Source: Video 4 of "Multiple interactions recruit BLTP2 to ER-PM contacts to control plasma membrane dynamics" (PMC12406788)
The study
The authors express tagged BLTP2, a bridge-like lipid transfer protein anchored in the endoplasmic reticulum (ER), in human and monkey cell lines, and test what determines where it sits in the cell, including at contacts between the ER and the plasma membrane (PM).

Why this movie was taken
It is part of the tests of whether the PM lipid PI(4,5)P2 matters for BLTP2 location. A live COS-7 cell co-expresses BLTP2^Halo (white, the only channel shown), FAM102B-GFP and the untagged muscarinic receptor M1R (neither shown). In the paper, BLTP2 signal can appear as patches at ER-PM contacts or spread through the ER. Oxo-M (10 µM), added after imaging starts, activates M1R and phospholipase C to deplete PI(4,5)P2; the antagonist atropine (50 µM) is added 8 min after Oxo-M. Single panel, confocal, one frame every 7 s; printed clock (min:s) from 00:00 to 13:23 in the last usable frame, with drug labels. Scale bar 5 µm.

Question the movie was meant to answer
Does the distribution of BLTP2 change after Oxo-M and after atropine, and if so how, when and where?

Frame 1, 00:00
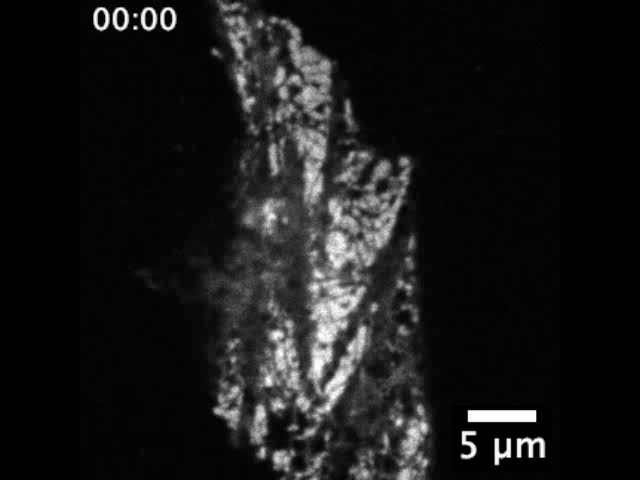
BLTP2 is an ER-anchored, rod-like protein thought, from other work, to carry lipids along a hydrophobic groove. Its ER end is fixed in the membrane, so it gathers at ER-PM contacts only when its far end finds a partner on the PM. FAM102B, co-expressed but not shown, is probably one such adaptor, and PI(4,5)P2, an acidic lipid of the inner PM leaflet, is the candidate cue. Oxo-M will drive M1R, Gq and phospholipase C to cleave PI(4,5)P2; atropine will then block the receptor so that lipid kinases can rebuild it. If BLTP2 needs this lipid, it should leave the contacts, spread through the ER, and later return.

At rest, before any drug label, much of this cell's BLTP2 is concentrated in bright, sharp-edged patches, several micrometres long and perforated by small dark gaps. This fits cortical ER held broadly against the PM, with the gaps probably where ER is absent or not attached. Long dark lanes between patches may be where actin bundles or adhesions keep ER away, though neither is labelled. A fainter, hazy signal elsewhere probably reports BLTP2 in ER outside contacts. With no PM or ER marker shown, contact identity rests on this pattern.

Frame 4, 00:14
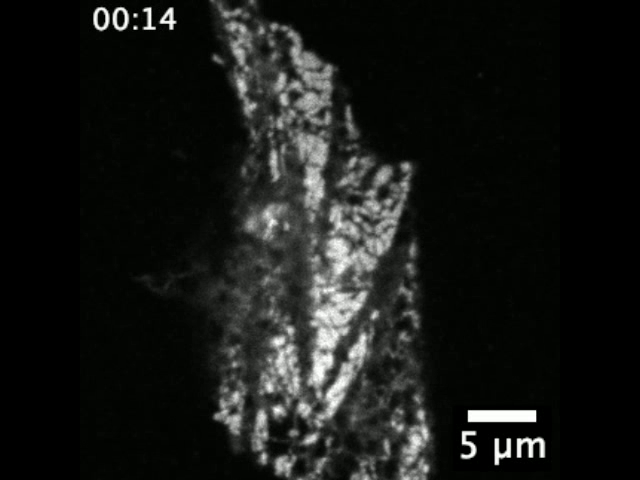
BLTP2 is holding steady at its presumed ER-PM contacts before any drug. Over 14 s the large patches keep their outlines, brightness and most of their small gaps, so the cortical ER there seems to be held in place. The whole pattern moves slightly together, which is probably drift rather than BLTP2 moving within the cell. This stability does not mean the molecules are fixed, because individual BLTP2 molecules could bind and leave while the patch keeps its shape.

The dimmer pool behaves differently. Beside the long oblique patch it resolves into a fine mesh of tubules whose links shift within seconds, and a thin faint strand becomes clearer at the cell's dim, spread side. This supports the earlier reading that the weak signal is BLTP2 in ER outside contacts, where tubules are free to remodel, although focus also affects how sharp they look. The interval gives a short baseline: a rapid loss of the patches after Oxo-M would stand out against it.

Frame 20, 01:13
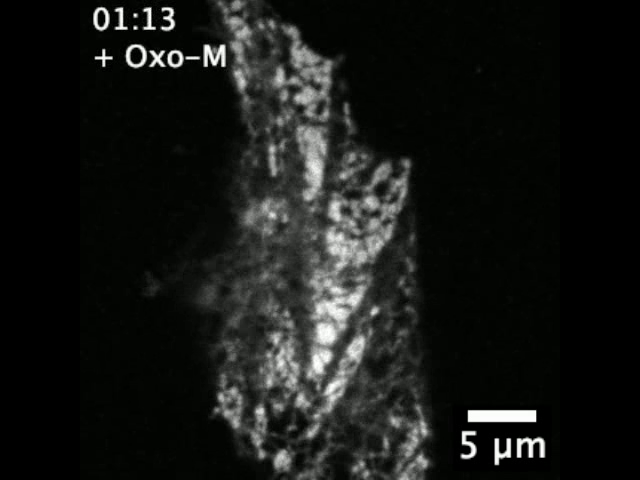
BLTP2 begins to leave its presumed contacts across the whole cell within about 7 s of the Oxo-M label, which first appears at 01:05. Until then most patches kept their outlines and brightness. By 01:13 the small patches along the cell margins and lower end are dimmer and more broken, and the large patches have dimmed too: small and large alike have lost roughly 7-11% of their signal. Small contacts therefore do not clearly fail first. Fine ER mesh is easier to see around them, as expected if BLTP2 is released into the rest of the ER, although the diffuse signal itself has not yet clearly risen.

Phospholipase C can deplete PI(4,5)P2 within seconds in other cells, so this may be early loss of PM binding, and its near-uniform start fits a signal that reaches the whole PM at once. The cause is not settled, though: some thinning at the lower right margin and rounding within the lower central patch had begun before the label, and adding drug can shift focus. Continued loss together with a rise in the diffuse signal would be the stronger test.

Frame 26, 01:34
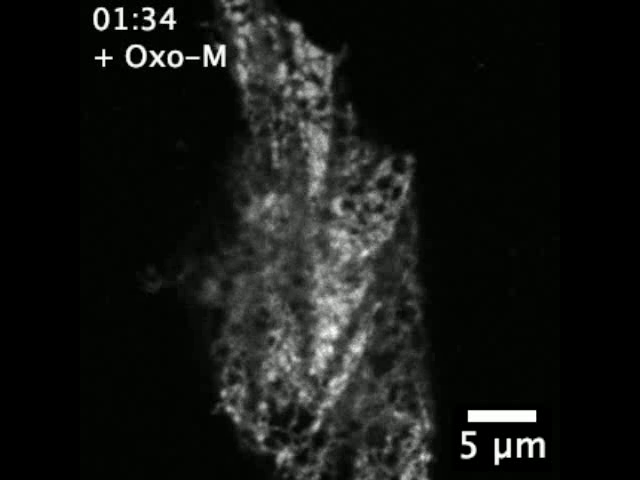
BLTP2 keeps leaving large and small contacts together, now with a rise in the diffuse signal, which meets the test set out earlier. By 01:34 the patches have lost roughly a fifth to over a quarter of their resting brightness, dimming steadily rather than in one step, and their sharp edges soften. The rounded bright domains at the lower end of the central patch fade in place. Meanwhile, BLTP2 rises by about a tenth in the surrounding haze, ER mesh and dark lane, so the contrast between patch and background falls. Bleaching alone would not strengthen the surrounding signal, and a simple loss of focus is less likely because fine tubules remain clear at the margins.

This fits PI(4,5)P2 loss weakening the PM attachment, with freed BLTP2 diffusing through the continuous ER membrane. The gain nearby is smaller than the loss, so much of the freed BLTP2 has probably spread into ER outside the imaged layer. Patch outlines still persist, so release is incomplete. The cortical ER itself may be staying or peeling away: the right-hand patch looks more like an open network, but without an ER marker these cannot be separated.

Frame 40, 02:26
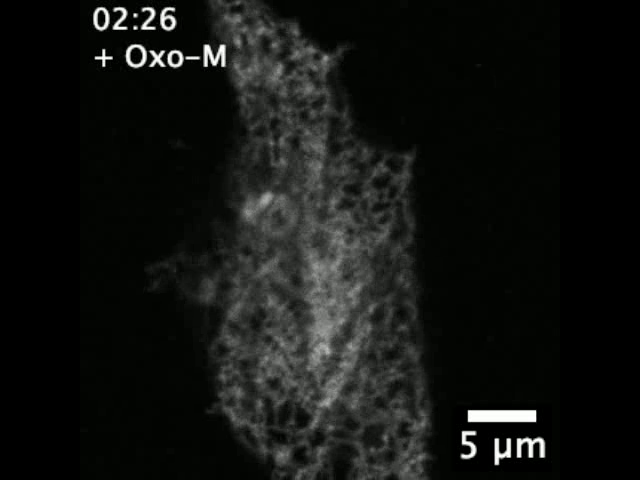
BLTP2 has now left most of its presumed ER-PM contacts and spread through the ER, a little over a minute after the Oxo-M label appeared. The patches fade gradually until about 01:56, then flatten more clearly by 02:18. The upper elongated and right-hand patches blend into a network of tubules, while the lower central and oblique patches leave only weak remnants. The dark lanes beside them partly fill with signal, as expected if freed BLTP2 diffuses through continuous ER.

ER still occupies the former right-hand patch as an open mesh, so BLTP2 release has not cleared the ER from this area, though the mesh may sit further from the PM. This graded loss fits falling PI(4,5)P2, which is not measured here. Overall dimming may include bleaching or spread out of the focal plane.

A short bright structure and a faint ring beside it now stand out. They do not follow the patches' loss and are probably internal membranes, perhaps revealed by a slight focus change.

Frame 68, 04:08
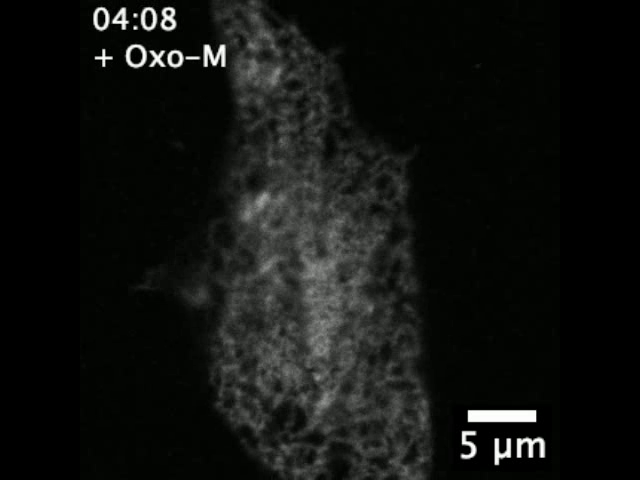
BLTP2 finishes leaving the contacts and settles into a new steady distribution through the ER. The last clear remnant, the oblique patch, loses its straight edges between 02:26 and about 03:17 and merges with the surrounding mesh, leaving only a small bright tip at its lower end. After that, the tubules keep rearranging but no patch re-forms. The slow tail after a faster initial loss could mean that a few well-tethered sites release last, and the lack of recovery fits continued receptor activity keeping PI(4,5)P2 low.

The central band stays somewhat brighter, but is now diffuse and soft-edged. It is probably mainly dense ER in a thicker part of the cell, although some residual contact cannot be excluded. The ER network still reaches the cell margins, so BLTP2 has redistributed without collapse of the ER. Modest overall dimming may be bleaching or focus. The short bright structure persists, supporting its being a separate pool that does not respond to Oxo-M.

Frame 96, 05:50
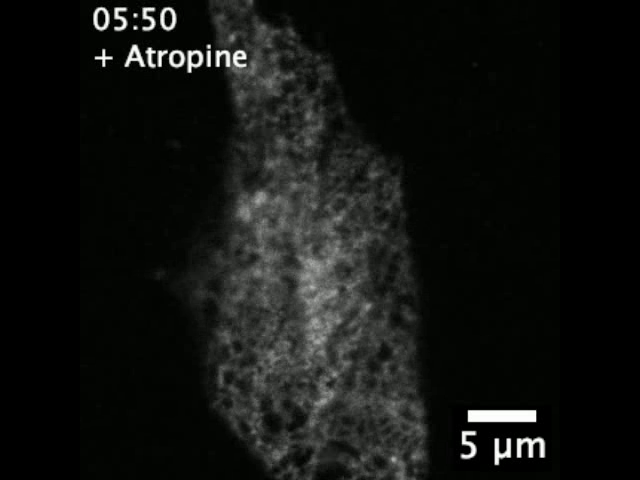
BLTP2 stays spread through the ER until atropine arrives, and by 05:50 it has not clearly begun to return to the PM. Through 04:59 the mesh remodels without re-forming patches, supporting a steady state under Oxo-M. The atropine label first appears at 05:06, about 4 min after the Oxo-M label on the printed clock rather than the stated 8 min.

By 05:28 and more so at 05:50, the central band, where a large patch once lay, is about 10% brighter and more mottled. The haze, the open mesh and the short bright structure brighten by a similar or larger share, however, so the old patches gain nothing over their surroundings. Blocking M1R should stop phospholipase C and let lipid kinases rebuild PI(4,5)P2, so a lag is plausible while the lipid and the attachments recover. One isolated bright spot near the lower right margin could be an early re-formed contact, but no broad, sharp-edged patch has returned.

A focal shift probably explains much of the general brightening: tubules become grainier across the cell, the side protrusion fades, and the short bright structure splits into spots. Growth confined to the old patch sites would distinguish recovery from refocusing.

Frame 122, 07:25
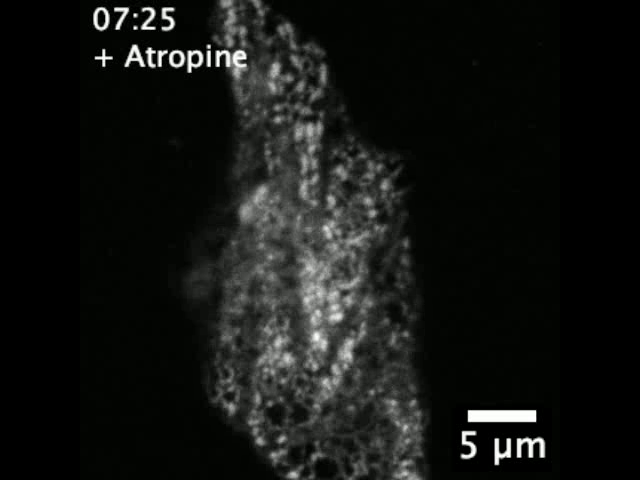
BLTP2 is returning to the PM, largely at the sites it left, which is the test set in the last note and makes refocusing alone an unlikely explanation. The upper elongated patch begins to outpace the surrounding haze at about 06:05-06:12, roughly a minute after the atropine label, as the first compact spots appear near the lower margins. The oblique patch is outlined again by 06:26. The central, right-hand and smaller left patches then sharpen, and by 07:25 the upper elongated patch has doubled in signal and the oblique patch has gained over half, while the open mesh at the lower right has not changed.

The haze between clusters does not fall as they brighten, and the signal of the whole section rises by over a tenth. BLTP2 is therefore probably being drawn partly from ER outside the imaged layer, not only from the nearby mesh.

This fits lipid kinases rebuilding PI(4,5)P2 once M1R is blocked, though the lipid is not measured here. Recovery is gradual and still incomplete: bright contacts cover a little under half their resting area, and instead of broad sheets BLTP2 forms beads and short rows that brighten and enlarge. Contacts probably re-form at many small points along the cortical ER. Their return beside the same lanes suggests that lasting cortical organisation, perhaps actin or adhesions, limits where ER can attach.

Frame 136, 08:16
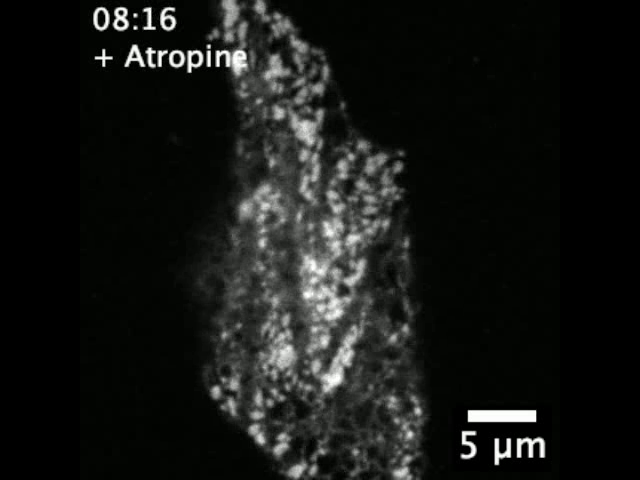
BLTP2 keeps accumulating at the re-formed contacts, which now grow and join. Over 51 s the area of bright contact rises from a little under half to about three quarters of its resting extent. The beads of the oblique patch merge into a nearly continuous bar, brightest at its lower end. Clusters in the central patch thicken and partly fuse, and the right-hand region changes from mesh with scattered dots to crowded, sharp-edged domains. At the lower left margin, BLTP2 shifts from open ER rings into compact spots. The haze between clusters stays about constant while the total signal in the section climbs, so recruitment from the wider ER, including ER outside the imaged layer, remains the best reading, although sharper focus may add contrast.

Growth outward from many small points suggests that each attachment holds ER close to the PM and so helps neighbouring tethers engage, like a zipper; this is a guess. Not every site gains steadily: one bright cluster below the central patch dims. Recovery is clearly slower than the loss was: contacts lost half their area within about 35 s of the Oxo-M label, but needed about two and a half minutes after the atropine label to regain half. Lipid resynthesis probably limits the return, and the broad resting sheets have not fully re-formed.

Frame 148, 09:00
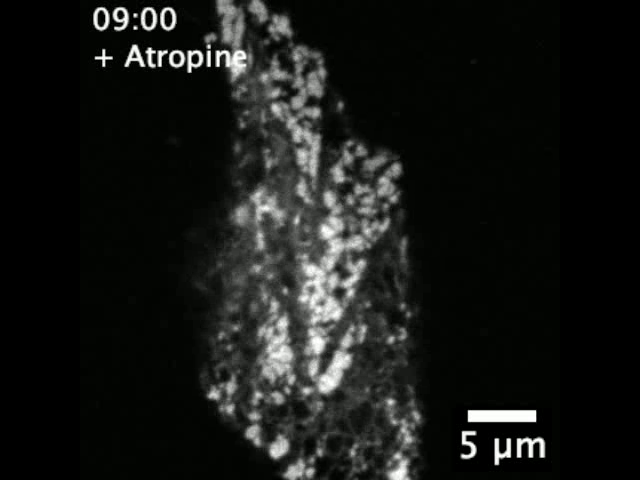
BLTP2 contacts are now maturing from beads into broader plaques, mostly by widening and joining at existing sites rather than by starting new ones. Over 44 s the lower half of the oblique patch thickens into a smooth, solid block, while its upper end stays as separate short clusters. Beads in the central patch link into a perforated sheet, and the upper elongated patch closes into a tapering strip with a straight edge along its lane. The domains become coarser rather than merely crisper, so refocusing does not explain this.

Some gaps persist as the sheet fills around them, including a dark hole in the central patch, so ER is probably absent or held off there. This recalls the perforated resting patches and supports the zipper guess, although ER flattening and BLTP2 recruitment cannot be separated.

Growth is uneven: at the lower left margin, one spot enlarges while several neighbours shrink or dim, perhaps because contacts compete for a limited BLTP2 pool. Open ER mesh still occupies much of the lower right.

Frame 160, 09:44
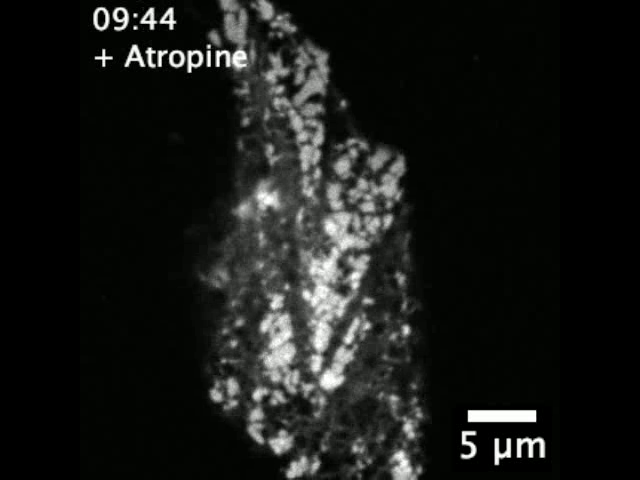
BLTP2 contacts remodel while they expand: neighbouring beads fuse into flat plates, some plaques lose ground, and by 09:44 bright contacts again cover about the area they did at rest. Over 44 s the upper elongated and right-hand patches gather into fewer, larger domains with smooth edges and fairly even brightness, and the central patch fills further around its persistent dark hole. Contact area grows by about a tenth while the brightness within contacts hardly changes. That suggests, as a guess, that BLTP2 packing within a plate nears a limit, so growth comes from widening the ER area apposed to the PM.

The oblique patch does the reverse. From about 09:14 its lower block narrows and splits into segments with a bright tip, while its upper clusters join into a short bar, so the solid block of the last note was not a stable end state. Local ER movement or tether turnover could do this even as PI(4,5)P2 probably recovers; a general reversal is unlikely because neighbouring patches consolidate. The interior at the lower right is mostly mesh with scattered spots, much as it was at rest, so about 4.5 min after the atropine label this is not a sign of failed recovery.

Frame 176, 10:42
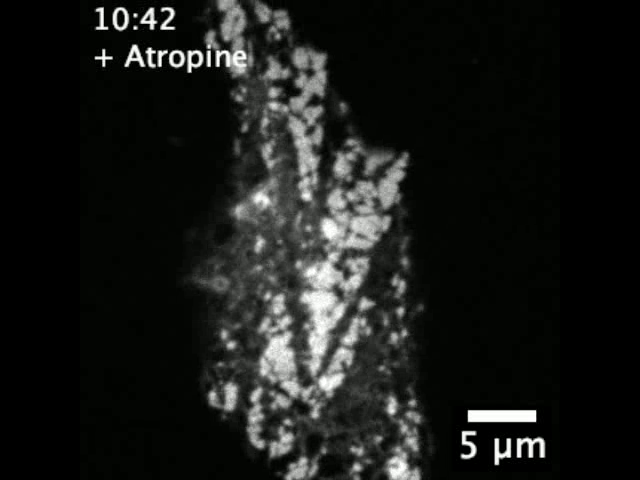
BLTP2 contacts keep coarsening and also gain ground: small domains join into a few smooth plates, and bright contacts now cover about a sixth more area than at rest, although some gaps between plates widen. Over 58 s the lower central patch fuses, mainly from 10:13, into one solid wedge with a straight edge along the lane beside the oblique patch. Beads at the base of the right-hand patch likewise close into a plate. Yet a cleft opens across the central patch, and the smaller patch to its left becomes solid below as its upper part breaks into clusters.

Local losses within an overall gain suggest that attached ER is being pulled together, or that larger contacts hold BLTP2 better; both are guesses. A whole-cell fall in PI(4,5)P2 or a focal shift would not readily give such opposite local changes. The straight edges still respect the old lanes. The oblique patch remains segmented, and the lower right keeps its resting arrangement of interior mesh with spots along the margin. About 5.5 min after the atropine label, recovery has therefore passed the resting extent without restoring each patch's resting shape.

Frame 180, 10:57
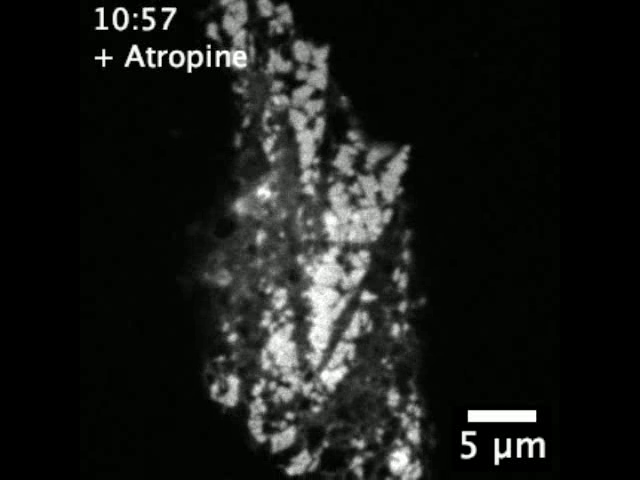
BLTP2 contacts keep fusing locally, and individual junctions now open or close within one or two 7 s frames. At the base of the right-hand patch, plates separated by thin seams at 10:42 join by 10:49 into one block with only pinprick gaps; its lower edge becomes straighter beside a cross-lane facing the central patch. The cleft across the central patch narrows and is partly bridged by 10:57, so the opening in the last note was not a lasting split.

Seams this narrow probably close when small ER movements bring neighbouring attached areas together, letting BLTP2 fill the join, which is quicker than building a contact anew. The straight edge again suggests a linear cortical barrier, perhaps actin, though none is labelled.

Loss continues alongside: the smaller patch to the left becomes ragged at its base, and the clusters beneath it fragment. The side protrusion also fades, so focus may have shifted slightly, but that would not by itself explain fusion and fragmentation in neighbouring patches.

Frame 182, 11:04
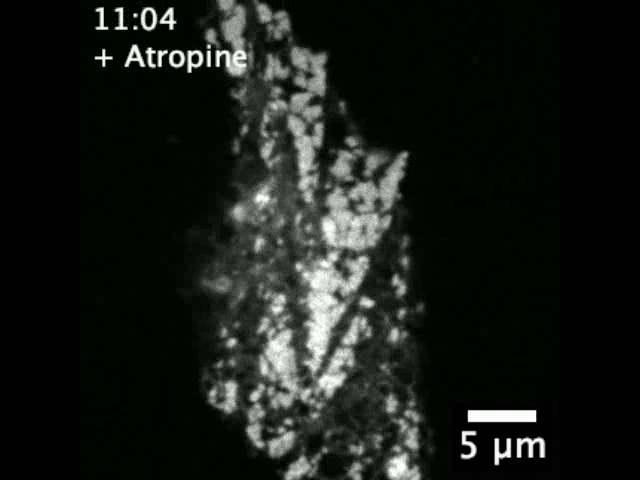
BLTP2 contacts barely change in extent over these 7 s, but their internal seams keep rearranging. In the central patch, the narrow oblique strip beside the lane largely merges with the main wedge as the seam between them fills, and the cleft higher up stays partly bridged. In the smaller patch to its left, a thin dark seam becomes clearer near the outer edge. At the base of the right-hand patch, small gaps are more visible again, so the join described in the last note may be less complete than it looked.

Such small, opposite changes fit ER membranes locally attaching and detaching within a largely stable contact, with BLTP2 following, rather than a cell-wide change in PI(4,5)P2. A single frame step cannot show whether they last. The whole pattern shifts together by about half a micrometre, probably drift, and the lanes move with it, so the patches keep their arrangement.

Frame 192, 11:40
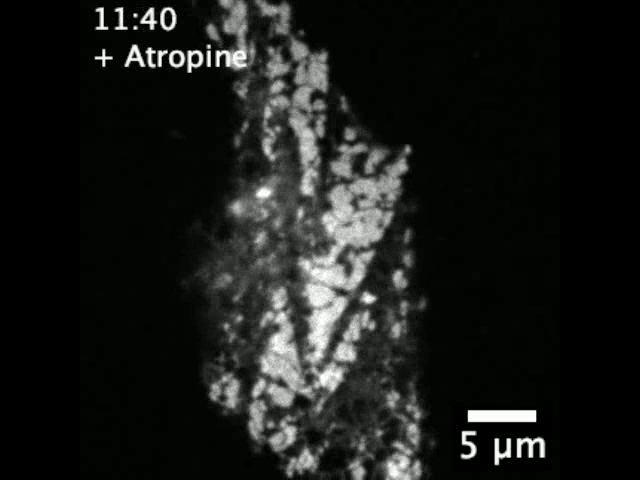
BLTP2 contacts keep exchanging territory, with a narrow split spreading through the central patch while its neighbours consolidate. By 11:11 a small notch appears at the patch's edge beside the oblique lane. It deepens, and by 11:33-11:40 thin seams run inward from it, separating upper and lower plates that both stay bright. Such a narrow cut suggests local ER separation or detachment, perhaps along a thin cortical filament, rather than falling PI(4,5)P2.

Meanwhile, the smaller patch to the left becomes a more solid wedge with a straight edge, reversing its earlier fragmentation, and plates in the right-hand patch join above its base. The oblique patch instead separates further into short blocks, with a thin tail emerging at its lower end.

A BLTP2-rich strand now bridges the central and right-hand patches, so the cross-lane suggested earlier as a barrier is at least locally passable. About 6.5 min after the atropine label was first noted, BLTP2 remains strongly recruited, but contact shapes are still dynamic.

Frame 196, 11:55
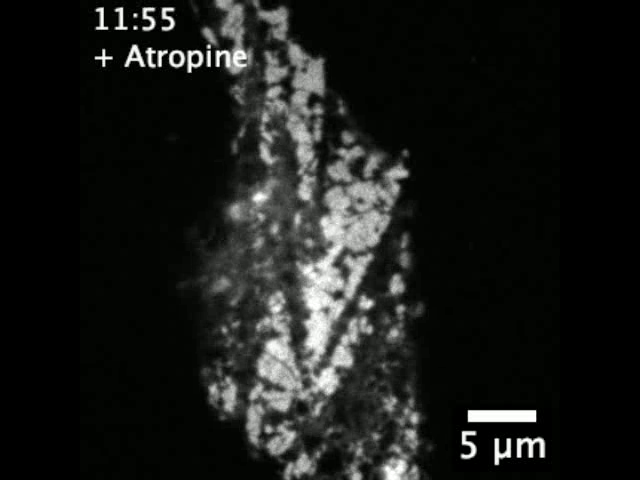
BLTP2 contacts close one seam and open others within 15 s, so the split in the central patch was not a lasting division. By 11:48 the seams running inward from its notch are filling, and by 11:55 the upper and lower plates are largely rejoined around a small dark gap. At the same time, the strip along the oblique lane separates from the upper plate as the gap between them lengthens. ER probably detaches and reattaches over very narrow zones while the surrounding contact holds.

The smaller patch to the left loses its solid form: a faint oblique seam sharpens by 11:48, and its upper end thins into beads. A seam this thin and straight could follow a cortical filament or an ER edge, but neither is labelled. The oblique patch's thin tail fades too.

The strand bridging the central and right-hand patches persists, supporting a real connection there. BLTP2 stays strongly recruited, so this looks like local ER rearrangement rather than renewed PI(4,5)P2 loss.

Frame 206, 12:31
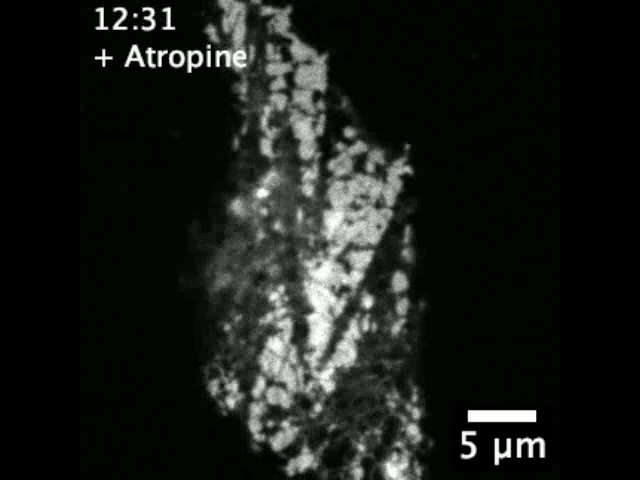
BLTP2 contacts close the gap along the oblique lane, so the strip's separation in the last note was temporary. From about 12:10 the upper end of the strip widens into a triangular plate, and by 12:31 it has largely joined the central patch and nearly meets the right-hand patch across a thin seam. The two patches now share an almost continuous straight edge along the oblique lane. The cross-lane is thus probably a gap that ER can fill, whereas the oblique lane still excludes contacts and remains the better candidate for a lasting cortical barrier. The bridging strand loses its distinct outline as the plate beside it expands.

Elsewhere, attachment is lost or subdivided: the smaller patch to the left breaks into separate lumps, and the right-hand patch's internal hole becomes several irregular gaps. About 7 min after the atropine label was first noted, BLTP2 remains strongly recruited, so these opposite local changes again favour ER rearrangement over a cell-wide PI(4,5)P2 change. Open mesh persists at the lower right.

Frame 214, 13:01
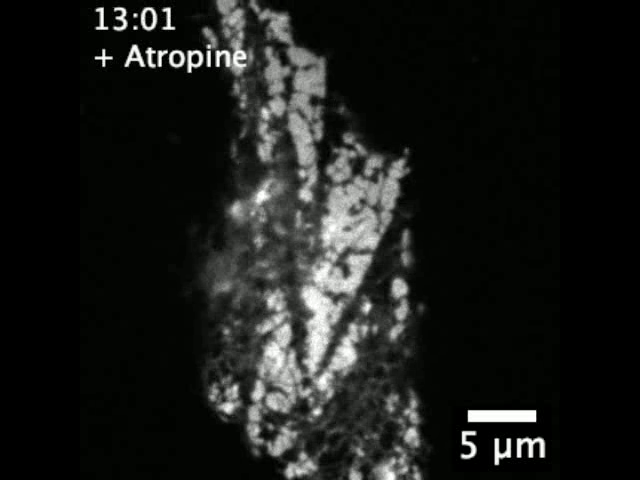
BLTP2 contacts keep their overall territory but redraw their internal boundaries, with plates fusing along one axis while a seam reopens across another. Through 12:39-12:46 the triangular plate beside the oblique lane joins the upper central plate into one block around a curved dark gap. By 12:53-13:01 a narrow oblique seam separates that block from the lower wedge, both of which stay bright. This lies at almost the same place as the split seen at 11:33-11:40, so the site may be a recurrent weak point where ER attachment gives way, perhaps over a cortical filament.

The seam facing the right-hand patch persists at its outer end instead of closing, so the two patches have not fully fused. In the upper elongated patch, short segments merge into a smooth bar, again suggesting that neighbouring contacts join once their gaps narrow.

Nearly 8 min after the atropine label, BLTP2 remains strongly recruited. Bright contacts cover almost the same area as 30 s earlier, well above their resting extent, so recovery has reached a plateau in area while local remodelling continues.

